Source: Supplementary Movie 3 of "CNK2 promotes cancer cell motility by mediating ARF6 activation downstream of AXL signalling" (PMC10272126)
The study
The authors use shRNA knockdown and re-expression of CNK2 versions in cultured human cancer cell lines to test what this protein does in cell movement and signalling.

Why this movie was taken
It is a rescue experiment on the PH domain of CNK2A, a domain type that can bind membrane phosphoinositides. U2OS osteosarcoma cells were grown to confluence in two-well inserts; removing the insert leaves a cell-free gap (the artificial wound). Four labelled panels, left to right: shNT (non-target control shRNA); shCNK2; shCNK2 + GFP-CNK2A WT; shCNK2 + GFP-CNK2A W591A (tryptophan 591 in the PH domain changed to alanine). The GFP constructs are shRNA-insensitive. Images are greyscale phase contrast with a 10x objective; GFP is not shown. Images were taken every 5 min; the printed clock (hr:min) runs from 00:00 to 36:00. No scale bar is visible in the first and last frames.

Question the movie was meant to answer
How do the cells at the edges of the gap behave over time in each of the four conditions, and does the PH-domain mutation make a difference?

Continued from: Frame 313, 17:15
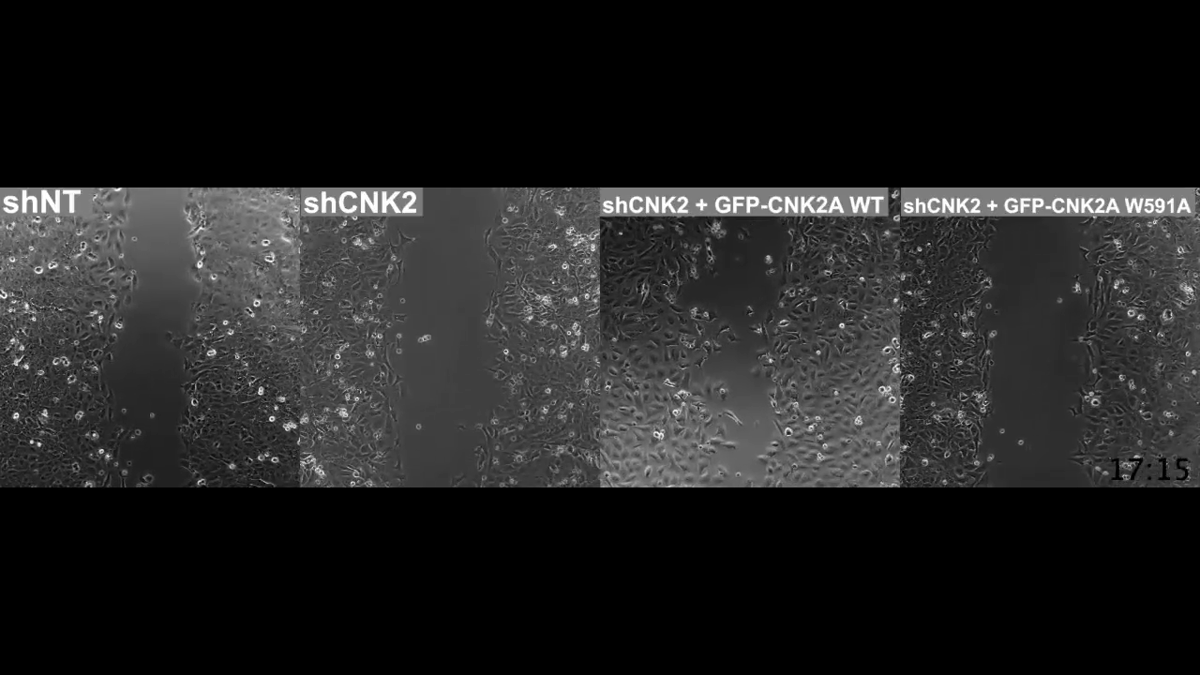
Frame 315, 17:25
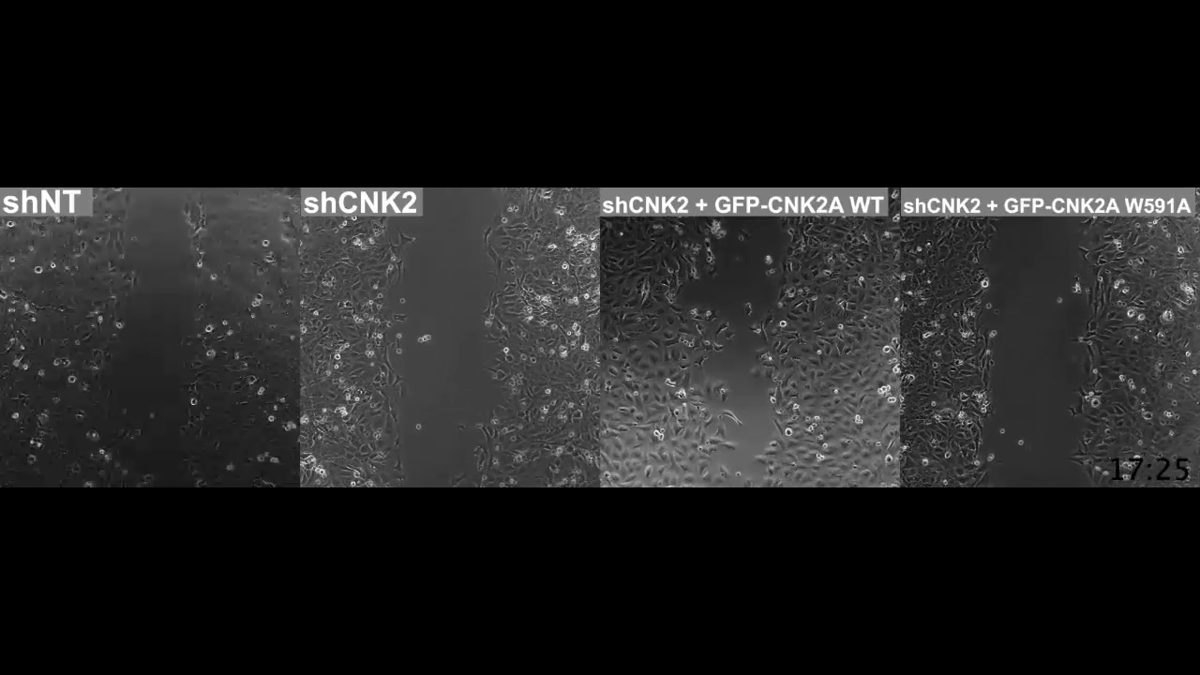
The fronts hold in all four conditions, as expected for ten minutes of slow mesenchymal crawling, so the shNT and wild-type lead over shCNK2 and W591A is unchanged. In shNT the flat cells, including the leaders jutting into the gap, almost vanish, but the panel has dimmed and lost contrast while the bright round cells keep their places, so this is not retraction or detachment.

What does change is cell rounding. Just behind the protruding shNT front, a cell that showed only a curved bright rim at 17:15 is a compact, bright-rimmed sphere by 17:25. This is probably mitotic entry, when cells in general disassemble focal adhesions and stiffen the actomyosin cortex, and it is unlikely to be an effect of dimming, which would weaken a rim. Deeper in the sheet, a round cell and its elongated neighbour become a tight cluster with a small separate body nearby. Division or simple shifting of loosely attached cells could explain that, and the lost contrast prevents choosing.

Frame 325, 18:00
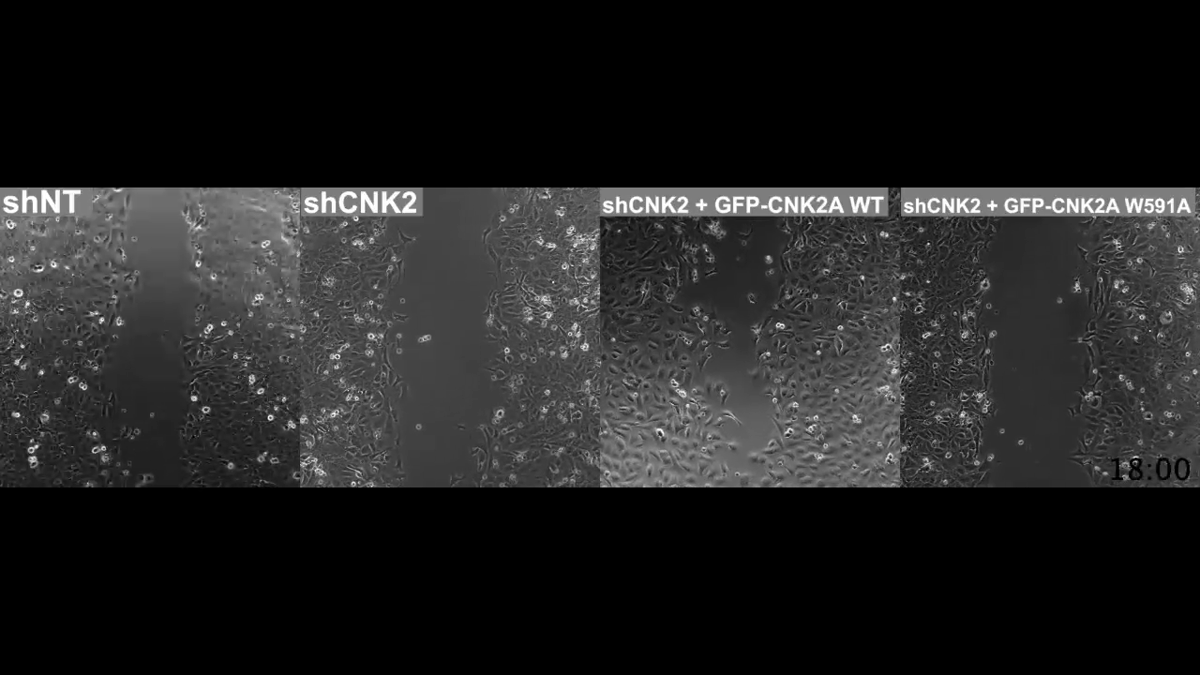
Mitosis dominates this interval. In shNT, the cell just behind the protruding front that had rounded by 17:25 stays spherical through 17:50 and is a touching pair by 18:00, which supports my reading of mitotic entry. Its roughly 35–45 minutes from rounding to furrowing fit the time cells generally need to build a spindle and align chromosomes, with rapid cleavage at the end. A deeper cell splits between 17:30 and 17:45. In the cluster I could not interpret, the upper round cell becomes a pair by 18:00, favouring division there. A round cell near the wild-type rescue margin also pairs by 17:45.

Close to the shNT front, another round cell loses its rim and flattens by 17:45–18:00 while its neighbours brighten, so it is probably rebuilding adhesions and re-spreading.

The shNT leaders reappear in place as contrast returns, confirming they had not retracted. The margins barely move in any condition, leaving the W591A comparison unchanged.

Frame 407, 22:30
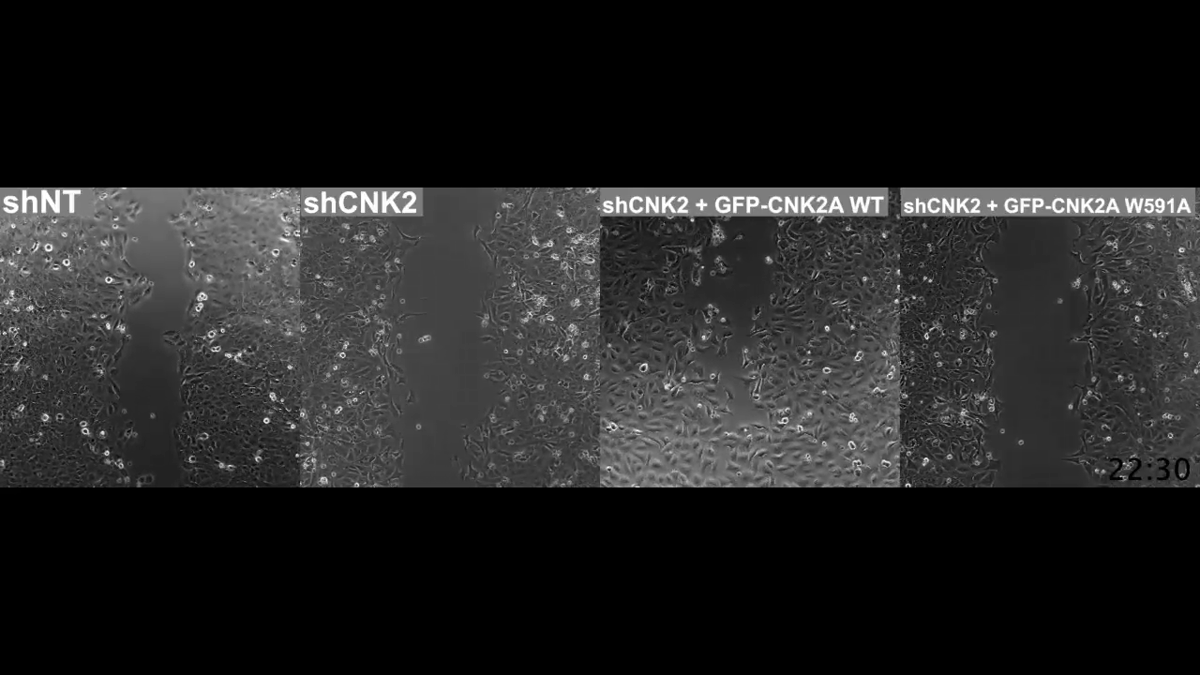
The wild-type rescue now closes fastest: its opposing sheets meet or nearly meet below the upper bay, leaving a small pocket beneath, as followers fill in around the early leaders. shNT also gains ground, with a cluster on the side away from shCNK2 crawling inward mainly before 21:05. Opposite it, a flat leader barely advances while neighbours join it from behind, suggesting that its protrusion stays anchored and provides a path for followers. shCNK2 and W591A gain little and keep wide gaps, so W591A now looks closer to knockdown. That fits a need for PH-domain function, probably in membrane recruitment, although unequal expression could also explain it.

Mitosis continues at the shNT margin. An edge cell is spherical by 21:05, elongated at 21:30 and a pair by 21:45; the cell below is round by 21:45 and paired by 22:30. The upper division looks irregular: from about 21:50 a third round body joins its pair, and by 22:30 they form a three-lobed cluster. This could be a three-way cleavage or a neighbour rounding up against the daughters. The daughters seen at 18:00 largely re-spread by 19:30, supporting a brief pause in crawling.

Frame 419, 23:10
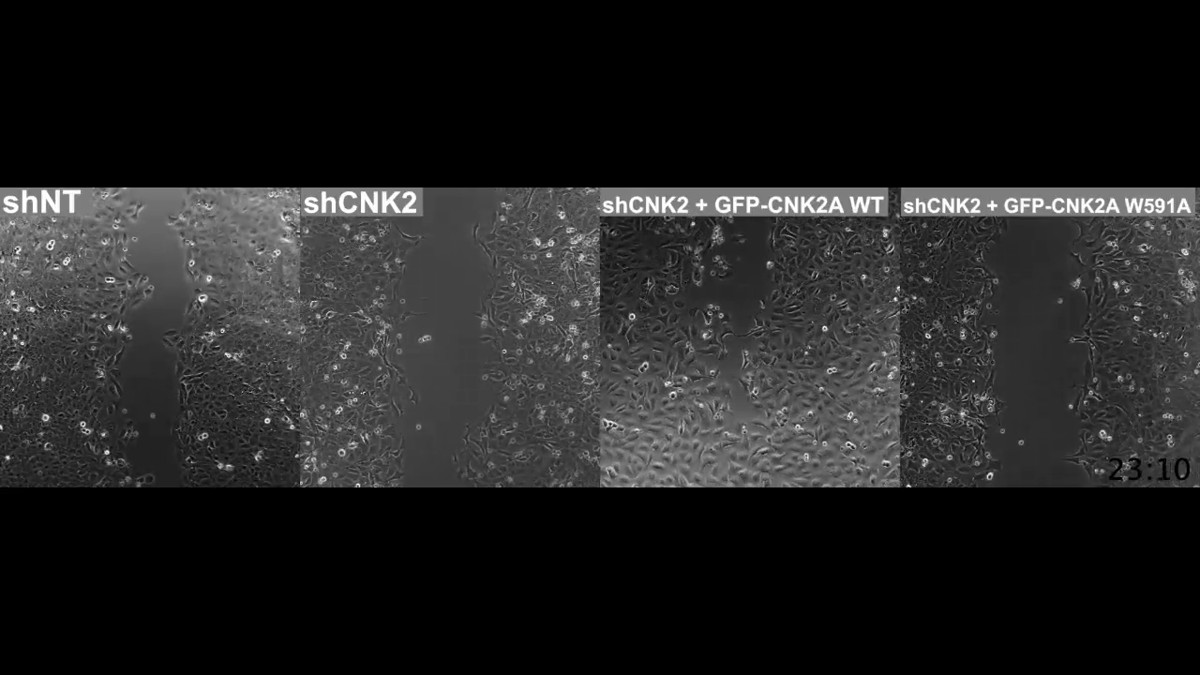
Division and post-mitotic re-spreading dominate these 40 minutes in shNT, while the gaps hardly narrow. Behind the protruding leaders, one cell stays spherical at 22:35 and is a touching pair by 22:45. It is still a rounded pair at 23:10, so its daughters have cleaved but not yet rebuilt adhesions.

On the opposite side, a sphere just behind the flat leader becomes a pair by 22:35, loses its bright rims from about 22:50 and is largely flattened by 23:10. At the margin above the leader, the lower of the two dividing cells also has daughters flattening by 23:00. The upper one behaves differently: its three-lobed cluster condenses until, by 23:00, one bright body with a two-lobed dark interior remains. Its daughters may have stayed joined by incomplete cleavage, or one rounded lobe may have flattened away. Re-spreading therefore varies between neighbours, probably with how quickly integrin adhesions reform and the cortex relaxes, and local crowding may contribute.

The flat leader and the opposing cluster hold position. The wild-type rescue keeps its near-contact and remaining pocket, and shCNK2 and W591A stay wide open, leaving the W591A comparison unchanged.

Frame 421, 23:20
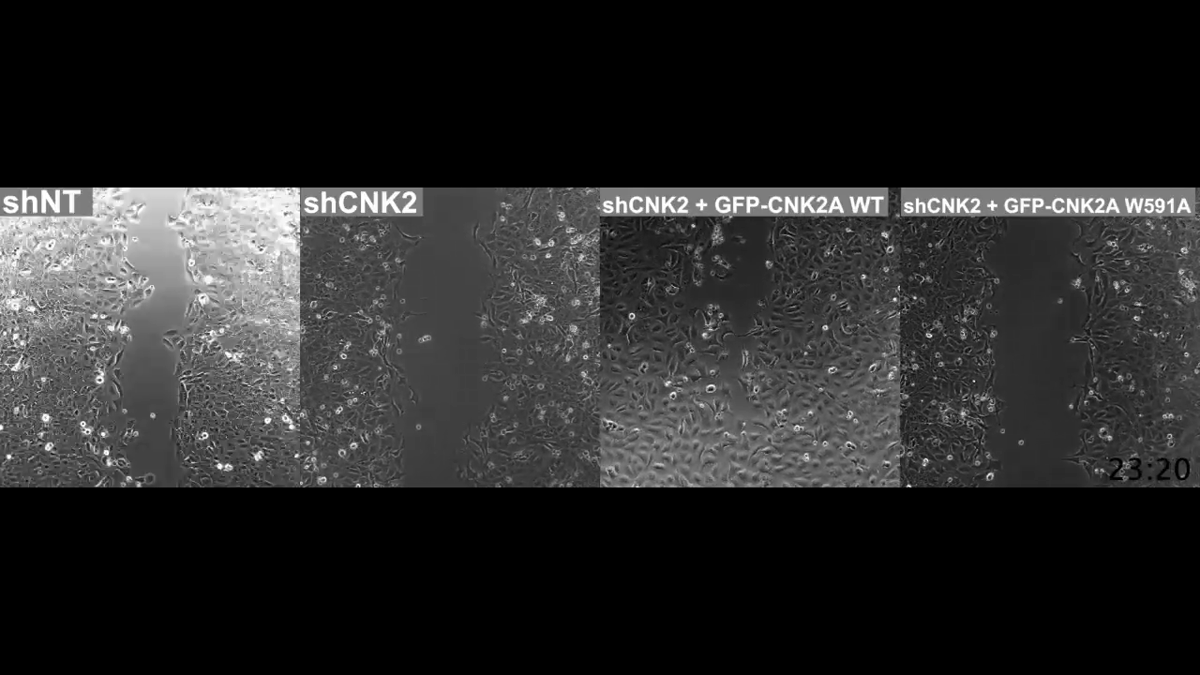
The sheets did not measurably advance in these ten minutes in any condition, as expected for slow crawling in which each edge cell must repeat protrusion, adhesion and rear release many times to gain a cell length. In shNT, the flat leader and the facing cluster keep their positions and outlines, so both probably remain anchored by their adhesions, with any lamellipodial cycling too small to resolve here.

Just behind the shNT margin, above the flat leader, a large round body remains from the edge cell that divided by 21:45. It is still bright about an hour and a half after cleavage began, while the daughters of the division below it have already flattened. Incomplete cleavage or slow rebuilding of adhesions could explain the delay, and this interval cannot separate them. The panel has brightened sharply, which swells bright rims and washes out flat cells, so I would not read further rounding or daughter re-spreading from it.

The wild-type rescue keeps its near-contact, while shCNK2 and W591A stay wide open, so the evidence on the PH domain is unchanged.

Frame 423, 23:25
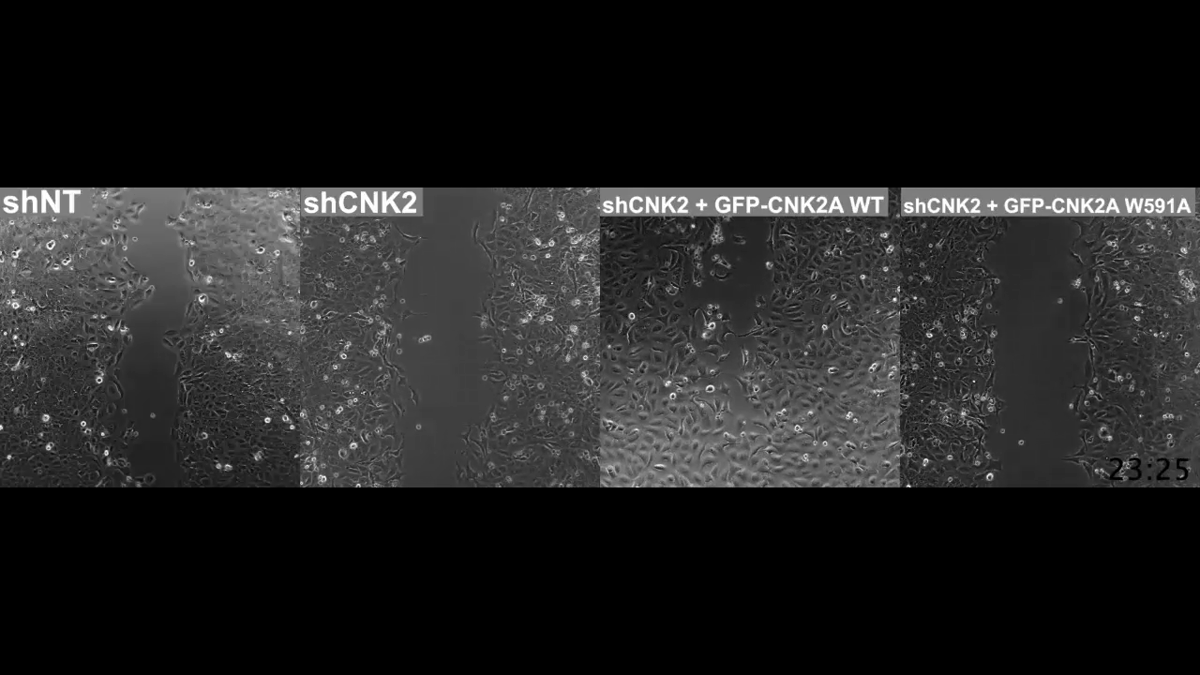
The sheets did not measurably advance in these five minutes, as expected for such slow crawling. In shNT, the flat leader, the cells joined to it from behind and the facing cluster keep their outlines, so their adhesions are probably still holding.

The large round body above the leader again shows its long, notched dark interior now that the glare has gone. It already had this two-lobed look at 23:10, so the notch is not a new furrow. It more likely marks two daughters still pressed together, or one incompletely cleaved cell, from the division seen before 21:45. Round cells deeper in the sheet regain crisp rims because the panel has dimmed, so I do not count them as newly rounded.

The wild-type rescue keeps its near-contact, and shCNK2 and W591A stay wide open, adding nothing on the PH domain.

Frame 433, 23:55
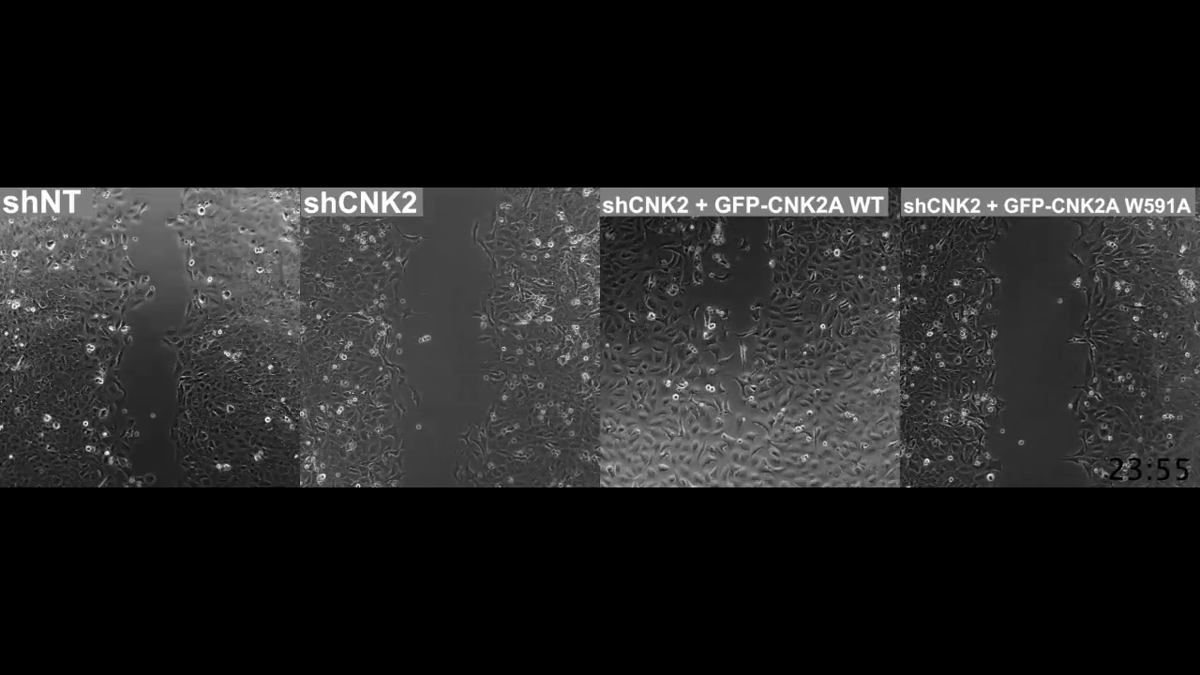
Division again outpaces crawling over this half hour: the margins hold in all four conditions, while several shNT cells in the sheet next to the shCNK2 panel change shape. Deeper in that sheet, a sphere present since 23:25 lengthens slightly by 23:50 and is a touching pair by 23:55, the rapid end of mitosis, consistent with anaphase elongation and furrowing. Closer to the front, a cell that was flat at 23:45 pulls into a ring-like rounded body by 23:50 and is more compact at 23:55. This is probably mitotic entry, with adhesions dismantled and the cortex stiffening within minutes.

The large body above the flat leader is finally re-spreading after its division two hours ago: it loses most of its bright rim by 23:45 and becomes lower and longer. It does not separate into two round cells, so its cleavage may have been incomplete. In MCF10A cells, spontaneous three-way mitoses can end in failed cytokinesis and polyploid cells (PMC13325660), but nuclei are not visible here and two overlapping daughters would look similar.

The W591A comparison is unchanged.

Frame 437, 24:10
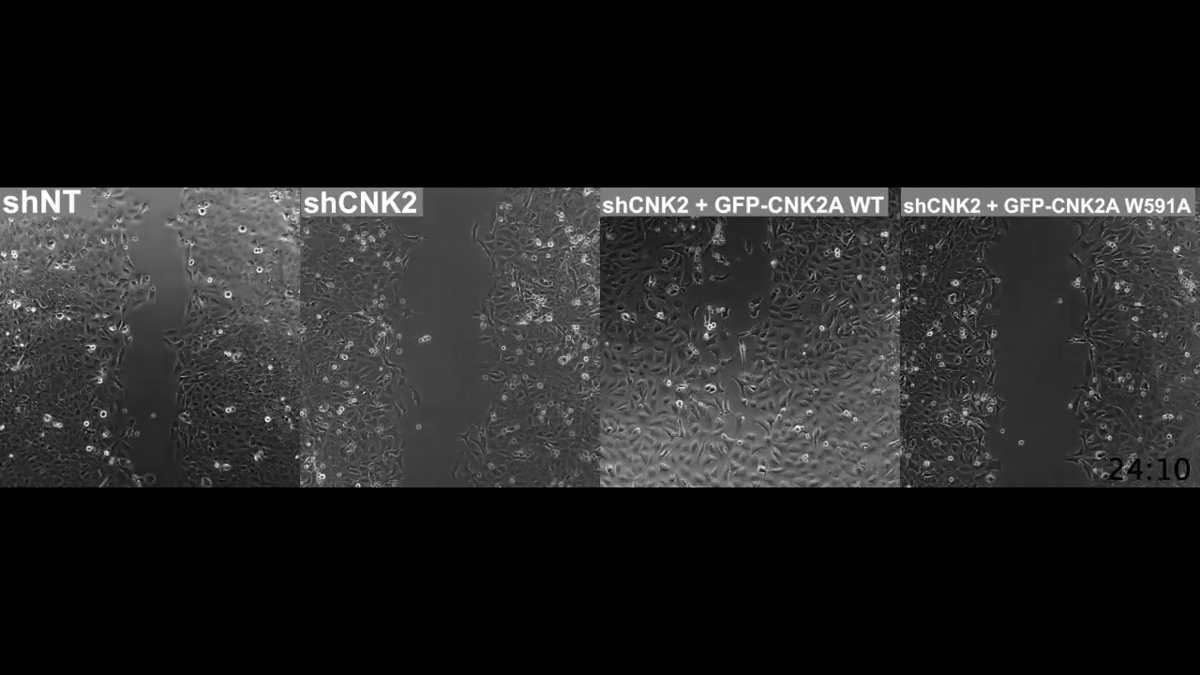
Cells keep moving through the rounding, cleavage and re-spreading stages of division, while the margins hold in all four conditions, as expected over 15 minutes of slow crawling. In shNT, the cell near the front that began rounding at 23:50 is now a compact, bright-rimmed sphere. Farther back, a partly rimmed cell also closes into a full ring by 24:10, so both are probably entering mitosis, with the cortex stiffening as adhesions come apart. The pair that cleaved by 23:55 stays rounded, so its daughters have not yet rebuilt adhesions.

The bright body above the flat leader loses its remaining rim and becomes narrow, spindle-like forms by 24:10. Its return to a flat shape therefore takes nearly two and a half hours from cleavage, against about one hour for the division just below it. One or two cells could lie there, so incomplete cleavage remains possible.

In the wild-type rescue, a sphere deep in the sheet facing W591A becomes a touching pair by 24:05, so division is not confined to shNT. None of this changes the W591A comparison.

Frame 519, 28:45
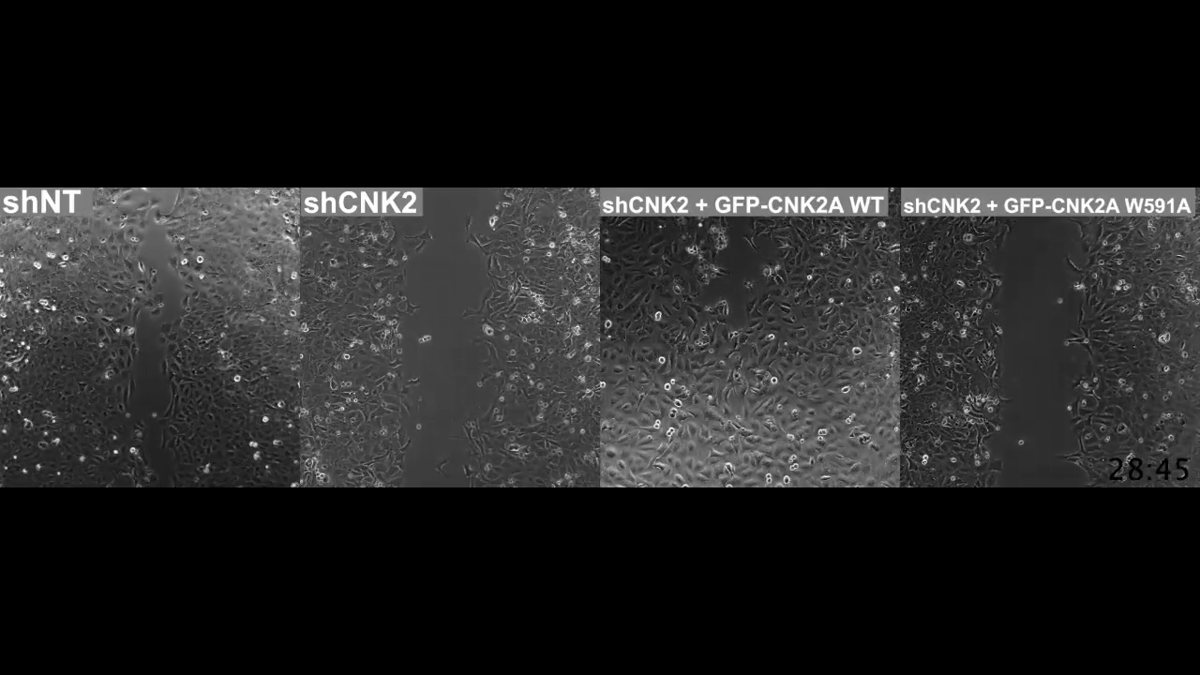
The wild-type rescue has now almost healed. Its two sheets have merged below the upper bay, the small lower pocket has filled, and the bay itself is shrinking, so followers have turned the early leader contacts into a continuous cell layer. shNT closes more evenly: both margins advance, the one facing away from shCNK2 somewhat more, and opposing cells nearly meet in places. Two shNT edge cells that fan into the gap from a bright clump at 25:00–25:45 lie along the margin by 27:15, which fits adhesive spindle cells turning and sliding rather than pushing straight ahead.

Division is still a short pause. Behind that margin, a touching pair absent at 27:15 is present at 28:00 and flattened by 28:45.

shCNK2 and W591A divide and rearrange cells too, yet their gaps stay wide, so W591A behaves like knockdown. This strengthens the case that rescue needs an intact PH domain, probably to bring CNK2A to membrane phosphoinositides, provided the mutant is expressed comparably.

